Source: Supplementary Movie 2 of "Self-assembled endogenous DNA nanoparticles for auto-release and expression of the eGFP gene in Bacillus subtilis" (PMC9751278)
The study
The authors build hollow DNA cubes about 50 nm wide ("citZ-boxes") from a B. subtilis gene, with a lid that the restriction enzyme BamHI can cut. They load plasmids into the cubes and test them as carriers into B. subtilis 168 protoplasts (cells whose wall has been digested with lysozyme).

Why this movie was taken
It follows live protoplasts after PEG-assisted transformation with GpY094, cubes loaded with plasmid pY094, which carries an eGFP gene and ampicillin resistance. Green is the eGFP channel (excitation 488 nm, detection 500–530 nm) on a confocal laser-scanning microscope; the cubes themselves are far too small to resolve and no Cy3 label is described for this sample. Single panel; cells kept at 37 °C in a dish. Described as a fast-forwarded 4 h recording; the frame interval and scale are not stated, no clock is visible in the first and last frames, and the exact delay between transformation and the first frame is unclear.

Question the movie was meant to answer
Does green fluorescence in the protoplasts change over the recording, and if so in which cells, when and where?

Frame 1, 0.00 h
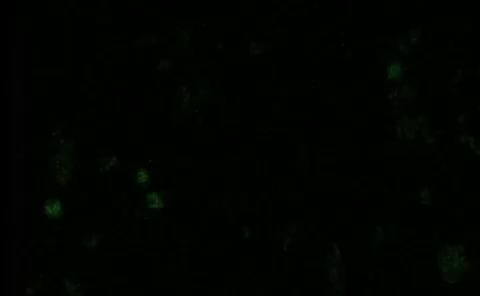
These are *B. subtilis* cells stripped of their wall by lysozyme, so only the plasma membrane separates the cytoplasm from the medium. Such protoplasts normally round up and need osmotic support. PEG crowds DNA against the membrane and is thought to destabilise the bilayer transiently, letting DNA in without the natural competence machinery. For GpY094 to work, the plasmid must enter, become accessible from its 50 nm cube and be transcribed and translated; eGFP must then fold and mature its chromophore using oxygen, usually over tens of minutes. Fluorescence therefore reports the end of that chain, and neither cube entry nor lid opening is seen directly. With little or no division, a stable protein like eGFP should accumulate rather than be diluted.

At the start, the population is mostly dark in the eGFP channel: about five rounded bodies give a weak signal, while others are barely above background. Without a scale, I cannot tell single protoplasts from small clumps. The brighter few may already be expressing, since some time has passed since transformation, but autofluorescence or dying cells could look similar. A rise confined to particular cells would favour new eGFP synthesis; a uniform, static glow would not.

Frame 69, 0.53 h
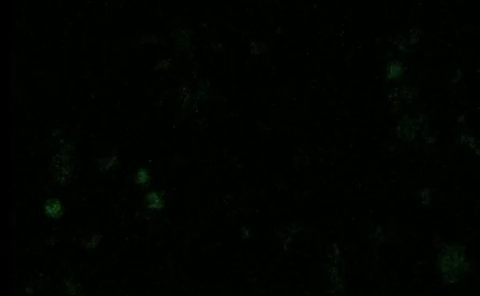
The protoplasts may be taking up, opening and expressing GpY094 during this first half hour, but the movie gives no second look at them. The same five or so bodies are brightest in the eGFP channel, and even the grain inside and between them repeats, so this is almost certainly one scan held across the frames. Small differences in texture are what video compression would produce.

The lack of change therefore says nothing about expression. Cells that recently took up pY094 could be releasing plasmid, building mRNA and protein, or waiting for eGFP chromophores to mature, and those that already glow could be brightening or fading unseen. Nor does it show that the bright bodies have settled on the dish or kept their membranes intact. It only fixes the starting state: a few bodies with weak signal among many near background, which could be early expressers, autofluorescent cells or dying ones. A new scan is needed before any of these can be told apart.

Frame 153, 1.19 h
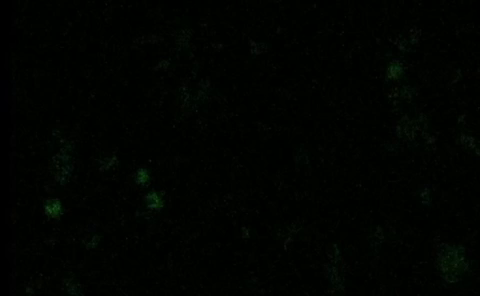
The protoplasts have still not been imaged afresh, so a rise in eGFP has been neither seen nor excluded. The grain in and around the bright bodies is the same as at the start, and the slightly crisper look of some dim patches, including one beside the bright pair and one below it, fits video compression and not the start of expression.

By the label, more than an hour has passed, longer than eGFP chromophore maturation usually takes. Because the picture is probably one held scan, however, that time cannot be used to argue that the dark majority took up no usable plasmid, or that it is delayed in release from the cube, transcription or translation. The bright bodies' steadiness likewise gives no evidence of retained eGFP, of synthesis balanced by bleaching, or of an intact membrane. All that can be said is that, when this scan was taken, only a few bodies carried clear signal.

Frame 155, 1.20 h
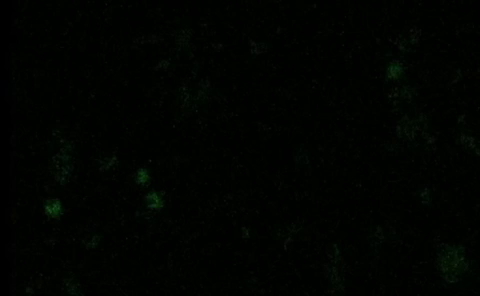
The protoplasts show nothing new here. The bright bodies, the dim patches near the pair and the grain between them are all unchanged, so the same scan is probably still on screen. Even with a fresh scan, an interval of under a minute would be too short for a cell to add a detectable amount of eGFP.

A burst, which would probably release soluble eGFP within seconds, could have been caught over so short a step, but only if the cells had been scanned again. Membrane integrity is therefore untested, and retained eGFP, continuing synthesis and autofluorescence all stay open.

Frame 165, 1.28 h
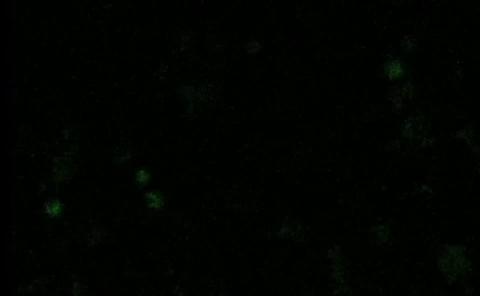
The cells are now seen in a genuinely new scan: the grain changes everywhere at once, giving the first real comparison with the start. The upper, isolated protoplast is about a third brighter in the eGFP channel and slightly broader, while the bright pair and the left-hand neighbour keep their place and are within about a tenth of their earlier signal. One rise of this size in one cell could be a small change in focus as easily as new eGFP.

The dim bodies behave differently. The one beside the pair is displaced and less than half as strong, the one below the pair has faded, and the elongated patch nearby is less distinct. Accumulating eGFP should brighten a cell steadily in place, so these are probably non-expressing protoplasts or debris, loosely held and passing through the focal plane, though noise also reshapes such faint signals.

The bright bodies have kept their signal from one scan to the next, so those that are wall-less cells have not visibly burst.

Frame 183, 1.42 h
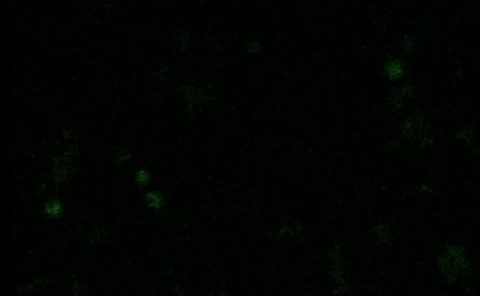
The protoplasts cannot be followed over these eight minutes. The four clearly bright bodies, the larger, dimmer one near the edge and the faint patches around the pair all keep even their fine grain, so this is probably the scan that has just appeared, held across video frames.

The stillness of the faint patches, including the elongated one, therefore does not show that they are settled. Their displacement and fading between the two scans remain the only real evidence, and still favour loosely held or out-of-focus material. In the same way, the bright bodies' steady eGFP-channel signal is no new test of synthesis, leakage or bursting, and retained eGFP, balanced synthesis and autofluorescence stay open.

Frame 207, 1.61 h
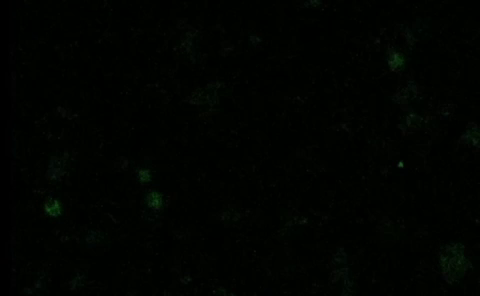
One protoplast is moving: the isolated bright body in the upper part of the field shifts by about two thirds of its own width in two steps, while the bright pair and its left-hand neighbour stay put. It is therefore not stage drift. This cell is probably only loosely attached and nudged by Brownian motion or fluid flow. It looks tighter and brighter for one scan, then returns to about its earlier level, which fits a change in focus better than eGFP synthesis or loss.

A compact spot, far smaller than the bright bodies, also appears below it where nothing comparable was visible. Expression should fill a cell gradually, so this abrupt arrival is more likely a small cell, membrane fragment or autofluorescent particle drifting into focus. It cannot be read as a cube, since these are unlabelled.

No other protoplast shows a convincing eGFP rise. The dim body at the nearby edge looks somewhat clearer, but it may be moving into view.

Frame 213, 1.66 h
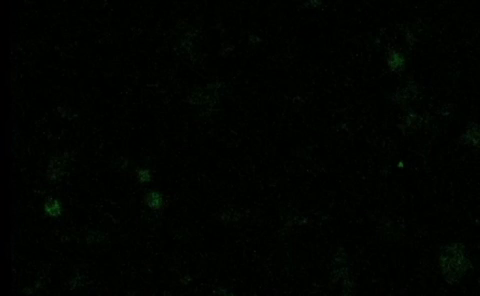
The protoplasts cannot be said to have changed or held steady over these three minutes. The bright bodies keep their place, outline and fine grain in the eGFP channel, which means that the same scan is probably still on screen.

The upper protoplast's stillness is therefore not evidence that it has resettled after its recent move, and it may still be only loosely held. The compact spot below it also looks identical, but for the same reason this does not show that it has stuck to the dish. It has been caught in just one scan so far, so a small cell, membrane fragment or autofluorescent particle passing through focus, or even a brief noise event, all remain possible. Three minutes is in any case too short to show eGFP building up in a protoplast.

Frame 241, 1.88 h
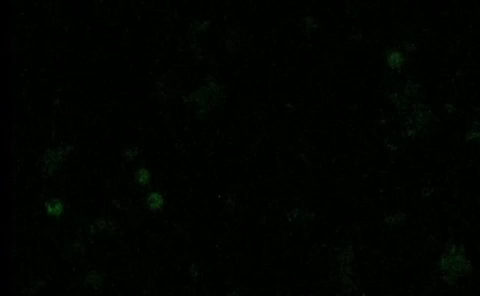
The protoplasts still show no clear eGFP rise over these 13 minutes, which span two new scans. The bright pair, its left-hand neighbour and the large body near the edge keep their place and show no lasting gain or loss, so none has visibly emptied its contents. The upper protoplast shifts by about a quarter of its width, then less, and ends softer and somewhat dimmer, which fits a small change in focus better than loss of eGFP.

The compact spot below it is gone in the first new scan and does not return. It was therefore seen in a single scan only, as expected for a small particle or membrane fragment drifting through focus, or for a noise event. Either way, it was not a cell steadily building up eGFP.

Broad, faint patches below the upper protoplast and above the left-hand neighbour recur in roughly the same places, with changing texture. They are probably out-of-focus or weakly autofluorescent cells; a slow start of expression would need a sustained climb, which is not evident yet.

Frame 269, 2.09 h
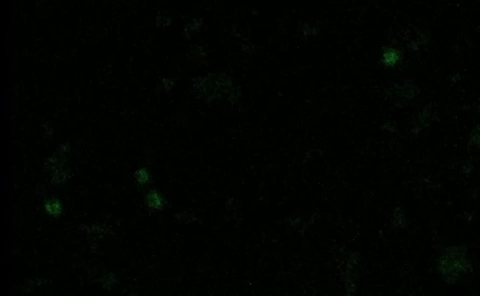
The upper protoplast reaches the strongest eGFP-channel signal it has shown so far, about twice that of the first scan. It stays soft and dim at first, then shifts by just under half its width and brightens with a blurred rim, and ends compact and about 70% brighter than when the interval began. The bright pair, left-hand neighbour and large body near the edge hold nearly steady, so a change in laser or detector gain is unlikely. Movement and sharpening accompany the rise, so a return to focus probably contributes. Because the peak exceeds its earlier ones, however, some new eGFP could be adding to it, which would show as a brightness that persists and climbs.

Its recovery supports my reading that the earlier dimming was a focus effect: a burst protoplast that had lost soluble eGFP should not regain its signal so quickly.

The broad faint patches below the upper protoplast thin and change shape instead of climbing, which weakens the idea that they are cells slowly starting expression.

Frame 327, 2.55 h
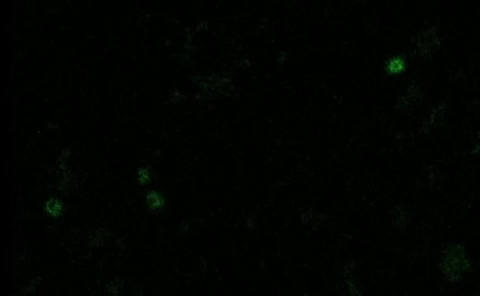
The upper protoplast is still moving through the focal plane, and now peaks at over three times its first eGFP-channel signal. It softens and dims in the first new scan, then shifts by more than half its width and is compact and bright in the very next one. A jump that large in one step, tied to movement, is hard to explain by protein synthesis alone. Yet each in-focus peak has been higher than the last, which is what a slow gain in eGFP sampled through changing focus would look like; brightness at matched focus is what matters.

The left-hand neighbour and the lower cell of the pair look like rings or crescents. Their darker area lies off-centre in the same part of each cell as in earlier scans, so it is probably a real region poor in eGFP. Large vacuoles are known from greatly enlarged protoplasts, including *B. subtilis* (PMC7582836), and could exclude soluble protein; packed DNA or signal held near the membrane are alternatives.

The dim body at the nearby edge fades, probably as it leaves the view. No dark protoplast has clearly joined the bright ones.

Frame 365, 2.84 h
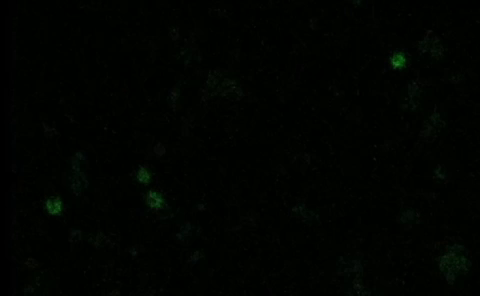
The upper protoplast now holds a strong eGFP-channel signal over three successive scans, without the deep dimming that followed its earlier peaks. It moves by about a third of its width and loses roughly a quarter of its peak, so it is probably staying near focus; this level is still well above anything before that peak. It shows no sign of lysis.

The pair and the left-hand neighbour have also gained: together they average about a third above their level in the early scans, while the large body near the edge has not changed. Each scan is noisy, but a rise shared by cells that hardly move is harder to blame on lateral movement, and fits slow eGFP accumulation or a small common shift in focus.

The dark areas in the left-hand neighbour and the pair's lower cell become shallower but stay in the same place, so they still look like real regions poor in eGFP, seen in slightly different sections.

The faint elongated patch above the left-hand neighbour shifts progressively toward the pair, so it may be a loosely held, out-of-focus cell or debris. No dark protoplast has convincingly begun expression.

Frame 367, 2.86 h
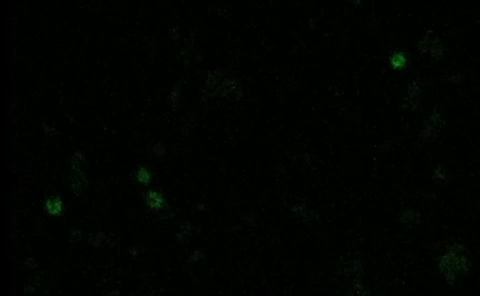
The protoplasts did not visibly change over this interval of about a minute. The upper protoplast, the bright pair, the left-hand neighbour and the large body near the edge all keep their eGFP-channel signal, place and outline. None has burst or emptied, and no dark neighbour has begun to express detectably. The faint elongated patch above the left-hand neighbour also stays put, so its earlier shift does not visibly continue here.

Even the fine grain inside the bright cells is almost identical, including a small darker patch in the lower cell of the pair. This is probably one scan carried over between video frames, so that patch is not independent evidence for a vacuole, and the steadiness is not a fresh test of membrane integrity. A minute is in any case too short for detectable eGFP accumulation, so retained eGFP, balanced synthesis and autofluorescence all remain possible.

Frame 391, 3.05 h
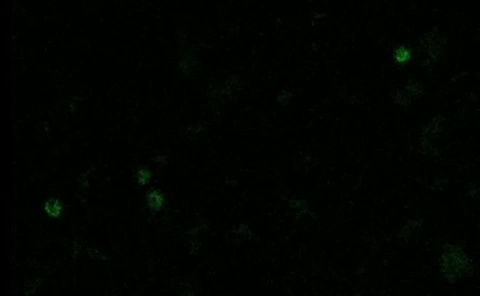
The upper protoplast is still loosely held and moving in and out of focus. It shifts sideways by nearly half its width, becoming broader and about a quarter dimmer, then moves again and is compact and bright in the next scan, slightly above its level at the start of this interval. The cells near the pair barely move, so this is not stage drift, and its recovery again argues against lysis. Even in its dim scan it stays nearly twice as bright as in the first scan, so focus would have to have improved lastingly, or eGFP to have risen.

The pair and the left-hand neighbour keep their modest gain while staying in place. The left-hand neighbour's signal is again a broken ring around a darker, off-centre area, and the pair's lower cell looks similar, each with the dark area where earlier scans had it. Random grain should not return to the same spot, so an internal region poor in eGFP is likely, whether a vacuole, packed DNA or signal concentrated near the membrane.

The dark protoplasts still show no convincing expression. The faint patches shift and change shape without climbing, including a new one left of the upper protoplast, so they are probably drifting or out-of-focus material.

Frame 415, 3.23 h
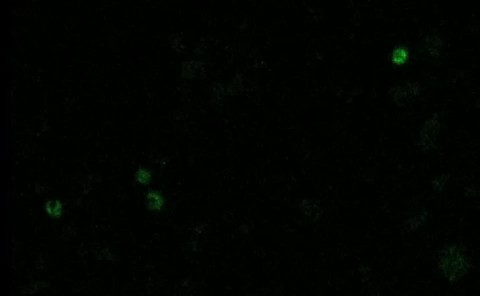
The upper protoplast brightens by about 40% and reaches its highest eGFP-channel signal yet, roughly four times that of the first scan. The gain comes in a single new scan, with a sideways shift of less than a quarter of its width. That is less movement than accompanied its earlier jumps, which makes new eGFP more plausible, although a slightly different focal plane could still contribute. The pair's cells rise slightly as well, the left-hand neighbour dips slightly, and the large body near the edge hardly changes, so a general change in detector or laser is unlikely.

Its signal is strongest around one side of a slightly darker, off-centre patch. The left-hand neighbour's dark interior now looks like a cleft reaching toward its rim, and the pair's lower cell shows its dark area more deeply than in most scans. Each recurs in the same part of its cell, which favours real regions poor in eGFP, perhaps vacuoles, though the optical section alters their shape.

The faint patch that had appeared left of the upper protoplast is gone, consistent with drifting material. No dark protoplast convincingly starts expression, and no bright one empties.

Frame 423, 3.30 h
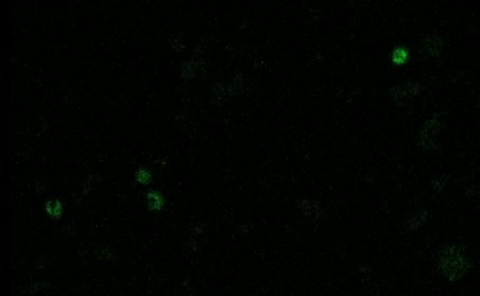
The protoplasts did not visibly change over these four minutes. The upper protoplast keeps the brighter look it had just gained, without moving or climbing further. The bright pair, the left-hand neighbour and the large body near the edge hold their eGFP-channel signal and outline. No dark protoplast starts to express detectably, and no bright one empties.

The grain in and around the cells is almost identical throughout, so this is probably one scan carried across video frames. The persistence of the cleft in the left-hand neighbour and the dark patch in the pair's lower cell therefore adds nothing to their recurrence across earlier scans. Nor does the upper protoplast's steady level test synthesis: only later scans showing it still bright, or brighter, at a similar focus would favour accumulating eGFP over a change in focal plane.

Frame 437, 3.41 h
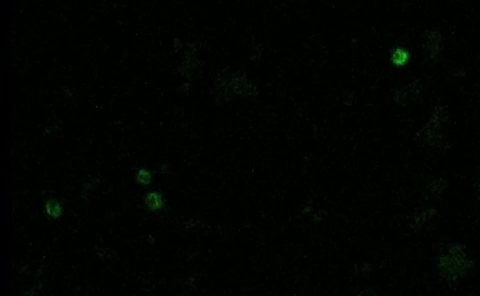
The upper protoplast gains again in a new scan, by about 15%, while moving less than a tenth of its width. A further rise with so little movement strengthens the case for accumulating eGFP, although an unchanged sideways position does not guarantee an unchanged focal plane. The pair and the left-hand neighbour change little in this step, but all three remain above their level in the early scans, the pair's lower cell by about half. Any synthesis is therefore strongest in the upper cell but need not be confined to it.

The upper cell's signal is uneven, brighter along its lower and outer side, with a darker off-centre patch that lies where the previous scan had it and is now deeper. The dark areas in the left-hand neighbour and the pair's lower cell also change shape but not place. A vacuole, packed DNA or another region poor in eGFP would do this; a shifting optical section would explain the changing shape.

The faint patches reshape without a sustained climb, so no dark protoplast has convincingly begun expression, and no bright one empties.

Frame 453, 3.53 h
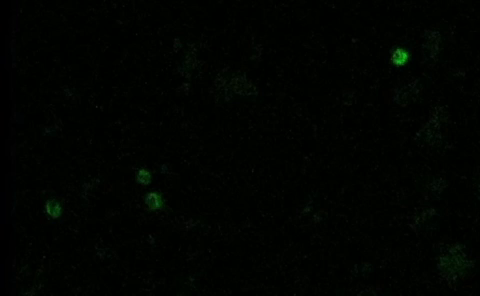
The protoplasts did not visibly change over these seven minutes. The upper protoplast keeps its raised eGFP-channel signal, stronger on its lower and outer side around the off-centre dark patch, but neither moves nor climbs further. The bright pair, the left-hand neighbour and the large body near the edge also hold their signal and outline.

The grain inside the bright cells is almost unchanged, including the left-hand neighbour's cleft and the darker patch in the pair's lower cell, so this is probably one scan carried across video frames. The upper protoplast's steadiness here is therefore neither a plateau in eGFP synthesis nor further evidence that its gain is real, and the absence of visible emptying is not a fresh test for lysis. The dark patches likewise gain no support beyond their recurrence in earlier, separate scans.

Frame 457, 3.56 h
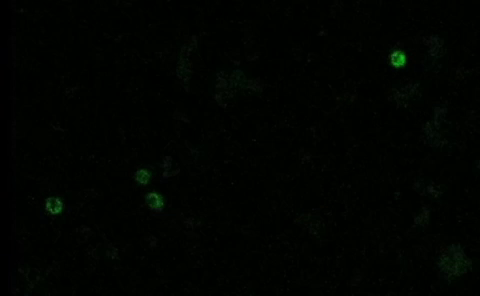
The left-hand neighbour brightens by nearly a third in a new scan, reaching its strongest eGFP-channel signal so far, about half above the first scan. It also moves by about a fifth of its width, so a changed focus may contribute, but it joins the pair's two cells, which hold a similar lasting gain while almost still. The large body near the edge does not share this rise, so it is not simply a brighter display. Slow eGFP accumulation in all four compact cells, or a common small shift in focus, could explain it.

The upper protoplast stays about as bright as before after shifting by about a fifth of its width, so its raised signal has now survived several distinct scans. It does not climb further.

The left-hand neighbour's cleft now looks like a rounder ring, with the darkest part on the same side, and the upper cell's off-centre dark patch also persists. Both fit a different view of the same interior region poor in eGFP, perhaps a vacuole, though nothing identifies it.

The faint patches only reshape. No dark protoplast convincingly begins expression, and no bright one empties.

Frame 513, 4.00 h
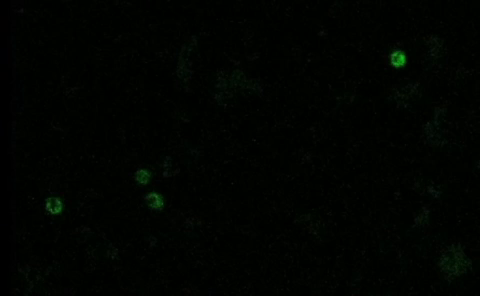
The protoplasts cannot be followed over these last 26 minutes. The upper protoplast keeps its raised eGFP-channel signal and off-centre dark patch, the left-hand neighbour keeps its ring around a darker area, and even their grain persists. This is probably the final scan held to the end of the movie, so it tests neither continued eGFP synthesis nor membrane integrity.

Across the recording, clear fluorescence stays confined to the few bodies that were bright at the start, and none visibly empties. All four compact ones end brighter: the upper protoplast about four and a half times its first signal, in a rise that began around 2.1 h and wavered as it moved through focus; the pair and the left-hand neighbour about one and a half times, mostly from about 2.4 h. The large body near the edge and the faint patches show no such rise, which argues against a general change in gain. The pattern fits a small minority accumulating eGFP from pY094, to very different degrees. A slow change in focus common to the settled cells could contribute, autofluorescence is not excluded without untreated protoplasts, and cube entry and opening remain unseen.

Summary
*B. subtilis* protoplasts, bounded only by membrane, can take up DNA when PEG brings it to the bilayer. A GpY094 cube's plasmid must then become accessible and be expressed before eGFP glows; only that last step is visible here. The movie appears to hold just 17 distinct scans: the first fills the opening 1.28 h and the last the final 26 minutes, so true times between scans are uncertain. At the start, four compact bodies and one larger, dimmer one gave a weak eGFP-channel signal. Through about 2 h none rose lastingly, while the isolated protoplast, away from the bright pair, began to move and fluctuate, probably crossing the focal plane. It then reached about twice its first signal at 2.09 h, over three times at 2.55 h and about four and a half times from 3.4 h, with dips between. The pair and its left-hand neighbour rose more slowly, mostly from about 2.4 h, to about one and a half times. The large body and the faint patches did not rise comparably. No dark protoplast convincingly became bright, and no bright one visibly emptied.

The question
Yes, fluorescence changes, but only in cells that already had signal. All four compact cells brighten: the isolated one strongly, the pair and its neighbour modestly, in the second half of the recording. The near-constant large body and faint patches argue against a laser or detector change, and the pair and neighbour hardly move, so sideways movement does not explain their gain. New eGFP is the likeliest reading. Focus still matters: the isolated cell's sudden jumps came with movement, and a slow focal shift toward the middle of all the settled cells could brighten them and sharpen their interiors together. Displayed brightness may not be proportional to eGFP. Without a view of all cells or untreated controls, the movie shows neither the transformed fraction nor that the cubes delivered the plasmid.

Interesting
First, the neighbour and the pair's lower cell have a darker, off-centre area that returns to the same part of the cell in nearly all scans, from early on, and deepens late; the isolated cell shows one in later scans. Random grain would not do this. Vacuoles form in greatly enlarged bacterial protoplasts, including *B. subtilis* (PMC7582836), and could exclude eGFP; a condensed nucleoid or signal near the membrane are alternatives. Confidence is moderate to high for a region poor in eGFP, low for its identity. Z-stacks with membrane and DNA dyes would separate these.

Second, the faint patches drift broadly in one direction, the clearest by about three cell widths over the movie, while the pair, its neighbour and the large body stay put. They may be loosely held or floating protoplasts lying out of focus, so some dim cells could be expressing unseen. Confidence is moderate for the drift and low for their identity. Transmitted light with z-stacks would test it.

Third, the four compact cells differ in their gain, about 4.5-fold against 1.5-fold. Different numbers of usable plasmids or a later start could cause this, as could focus in the moving cell. Confidence is moderate for the difference, low for its cause. Blocking translation, or photobleaching and following recovery, would separate new synthesis from retained eGFP, and z-stacks would remove the focus problem.

